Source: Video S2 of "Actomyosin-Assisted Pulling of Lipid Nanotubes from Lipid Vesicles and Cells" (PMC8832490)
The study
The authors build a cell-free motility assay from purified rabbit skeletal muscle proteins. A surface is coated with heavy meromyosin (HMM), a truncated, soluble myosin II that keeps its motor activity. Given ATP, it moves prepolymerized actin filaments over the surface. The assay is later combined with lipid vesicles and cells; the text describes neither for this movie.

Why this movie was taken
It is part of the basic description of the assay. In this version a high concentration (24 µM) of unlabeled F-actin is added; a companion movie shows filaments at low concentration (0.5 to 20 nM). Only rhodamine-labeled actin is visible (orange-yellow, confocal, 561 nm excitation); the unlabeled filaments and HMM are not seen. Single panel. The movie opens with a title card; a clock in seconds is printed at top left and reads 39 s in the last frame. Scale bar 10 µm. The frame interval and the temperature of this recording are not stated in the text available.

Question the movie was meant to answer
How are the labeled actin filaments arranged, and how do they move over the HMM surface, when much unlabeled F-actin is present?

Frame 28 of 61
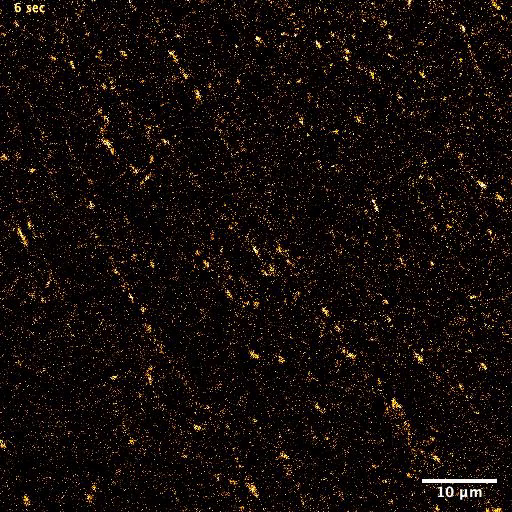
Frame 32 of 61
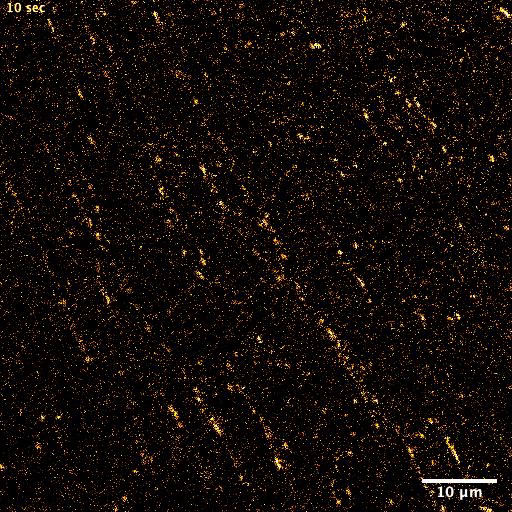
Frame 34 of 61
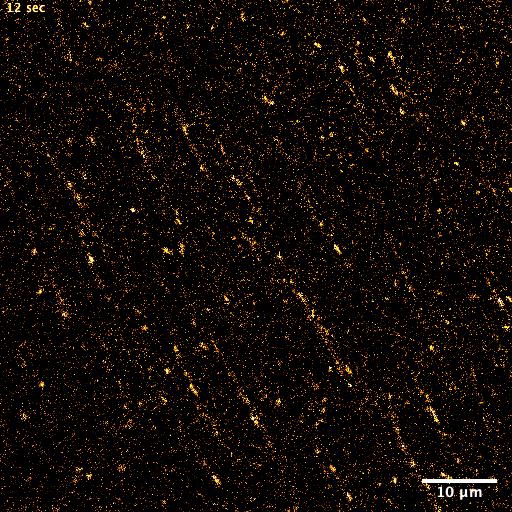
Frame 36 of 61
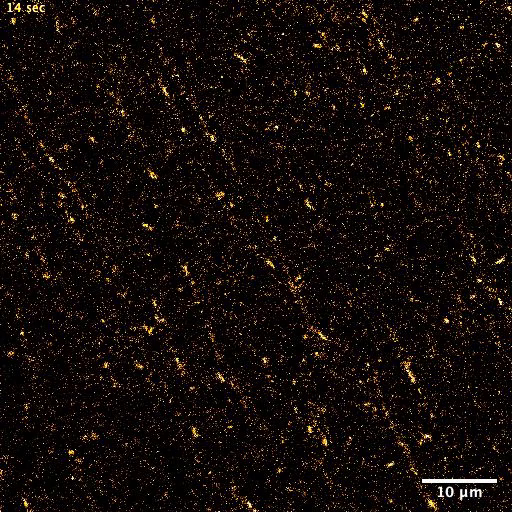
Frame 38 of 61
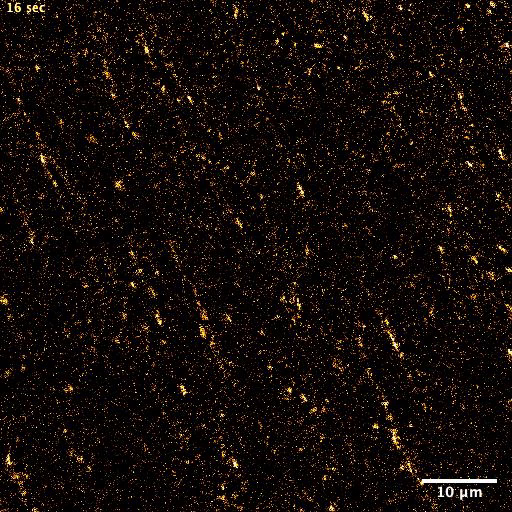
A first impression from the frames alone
The polar actin stream turns steadily in one sense, by about 30° in 33 s. Seen: the common heading swings from about 37° to about 8° off the field's vertical, clockwise as displayed, at a nearly constant 0.9°/s in every part of the field. Fixed labeled spots rule out stage drift or rotation. Followed tracers turn in the same sense as they glide. Inference: at about 3.1 µm/s this rate equals a path radius of roughly 200 µm, and would give a full turn in about 400 s if it continued. A fixed curved stream would not change the heading at one place, so the flow itself must be reorienting. One option is a large swirl or front passing over the field. A more novel option is a small chiral steering bias in each filament (helical actin, off-axis power stroke) that collisions average into a coherent rotation. Established: director rotation has been reported in dense microtubule-kinesin layers. One field with one sense of turning cannot separate these options.

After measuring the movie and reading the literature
Dense actin stream steadily turns clockwise while gliding
In one recording of a crowded layer of actin filaments driven by muscle myosin, the whole stream in view changed direction together, turning about 27 degrees clockwise in half a minute at constant speed; why it turns was not tested.

What is missing first: no wide view surrounds this field, only one such field exists, and the test on isolated filaments failed (8 usable tracks). The turn is measured; its cause is not.

When skeletal myosin fragments drive a crowded actin layer, filaments align and stream one way. Here the stream is polar (correlation 0.21 forward, 0.03 backward), but its direction is not fixed. From frame 28 to 61 the heading goes from 35° to 7° left of up, clockwise on screen, at 0.84°/s, while speed stays at 3.11 ± 0.07 µm/s. Streak orientation turns with it. Nine of nine tiles turn the same way. Fixed spots stay within about 1.3 pixels. The low-density movie and shuffled frames give no comparable signal.

The filaments themselves appear to turn. A bend carried along by the stream would leave each heading unchanged, but the along-stream gradient is near zero, so the co-moving rate is about 0.82°/s. Linked tracers support this more weakly: 36 of 51 turn clockwise, median 0.51°/s, and the 13 longest average 0.81 ± 0.20°/s.

The likeliest cause is a larger moving swirl. The wide-field movie shows swirls and bands that change heading over minutes, and the authors say swirls can change the global direction. Against this, a stationary swirl would not change the heading at a fixed place, a frozen bend would need about 8 µm/s (inference), and the wide-field movie runs at only about 1.1 µm/s. I give it 60%.

Chirality is an outside possibility. The wide field turns both ways: 146 of 264 matches clockwise, 93 counterclockwise. The net excess is 2.1° per 10 s, with intervals above zero, but an earlier, simpler test included zero at every setting, one quadrant turned the other way, and the field is one recording. A later paper calls rabbit skeletal myosin paths nearly straight, mean +0.47 ± 8.8°/µm, clockwise positive. That fits 0.27°/µm here but proves nothing. Image handedness is unverified.

The paper reports direction change by swirls in general, not in this movie: the caption says "one preferred direction", and the rose plot shows one axis. What is new is a rate, a uniformity and a sign for one field. Many fields over minutes, with known handedness and a wide view, would decide.

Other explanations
(1) Small chiral steering bias of each filament, made coherent by alignment (about 15%).
- For: uniform material turning of 0.27°/µm in 1 field. S3 pooled excess +2.1° per 10 s, +0.19°/µm; block-bootstrap 95% CIs 0.7-3.6, 0.9-3.4, 0.35-3.8 and 0.3-3.9 from finest to coarsest blocks. PMC12867714 lists rabbit skeletal myosin at +0.47 ± 8.8°/µm, clockwise positive.
- Against: that paper calls those paths nearly straight. In S3, 93 of 264 matches and 24 of 74 clusters turn counterclockwise; one quadrant-period is net counterclockwise (-1.3°) and two are near zero (+0.6, +0.7); at the coarsest blocking only 8 clusters are clockwise against 3. The orientation-based S3 test gave intervals including zero at all six settings. S3 is one field, so one dominant vortex could give the excess. The S1 test failed. Image handedness unverified.
(2) Reorientation by residual chamber flow or another outside cue (about 10%). For: dense layers are reported to align with inflow; nothing here monitors the solution. Against: constant speed, strongly polar motion, fixed spots unmoved.
(3) Other collective reorientation without a swirl or chirality, such as slow drift of a uniform polar order (about 10%). Fits the uniformity; not testable in one field.
(4) Passive bend carried with the filaments (about 2%): disfavoured by material turning.
(5) Stage or camera rotation, splice, or fixed curved stream (about 3% together): excluded by fixed spots, frame correlation, S1, and heading change in all 9 tiles.

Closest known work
Nearest: PMC8832490 (source, opened). Same movie; reports in general that swirls change the global direction. Left as new: the rate, uniformity, sign and co-moving character of the turn in 1 field.
- PMC12867714 (opened, passages read; PNAS 2026): Chara myosin XI drives clockwise curved filaments (18°/µm) and clockwise rings; rabbit skeletal myosin gives nearly straight paths (+0.47 ± 8.8°/µm) and is cited for polar streaming at high density. Same: dense actin gliding. Differs: strongly chiral motor, rings about 20 µm wide; no coherent turning of skeletal streams in the passages read.
- PMC7749307 (opened, passages): theory of interconverting polar and nematic actin patterns; no such turning in passages read.
- PMC11129142 (opened, passages): nematic swarms on grooved surfaces; no steady turning in passages read.
- PMC9095588, PMC9894751 (abstract openings only): polar actin patterns on a sphere; chirality control of gliding microtubules by an actin nematic.
- PMC3228459 (tried, not available).
- Kim et al. 2018, Soft Matter, chirality in microtubule-kinesin layers: seen only as a reference, not opened; a lead. The search did not reach much of the dense-actin literature.

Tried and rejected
- Orientation-field turning in S3: 47-49 of 72-74 clusters clockwise at the loosest setting, but all six intervals include zero. The rotation-matching test came afterwards, so its interval is exploratory.
- Curvature of isolated filaments in S1: only 8 tracks, slow and noise-dominated. The low-density chirality test is not done; it is not a negative result.
- File-axis angle as a test for lag between file and heading: not decisive.
- A first S3 script returned no output.

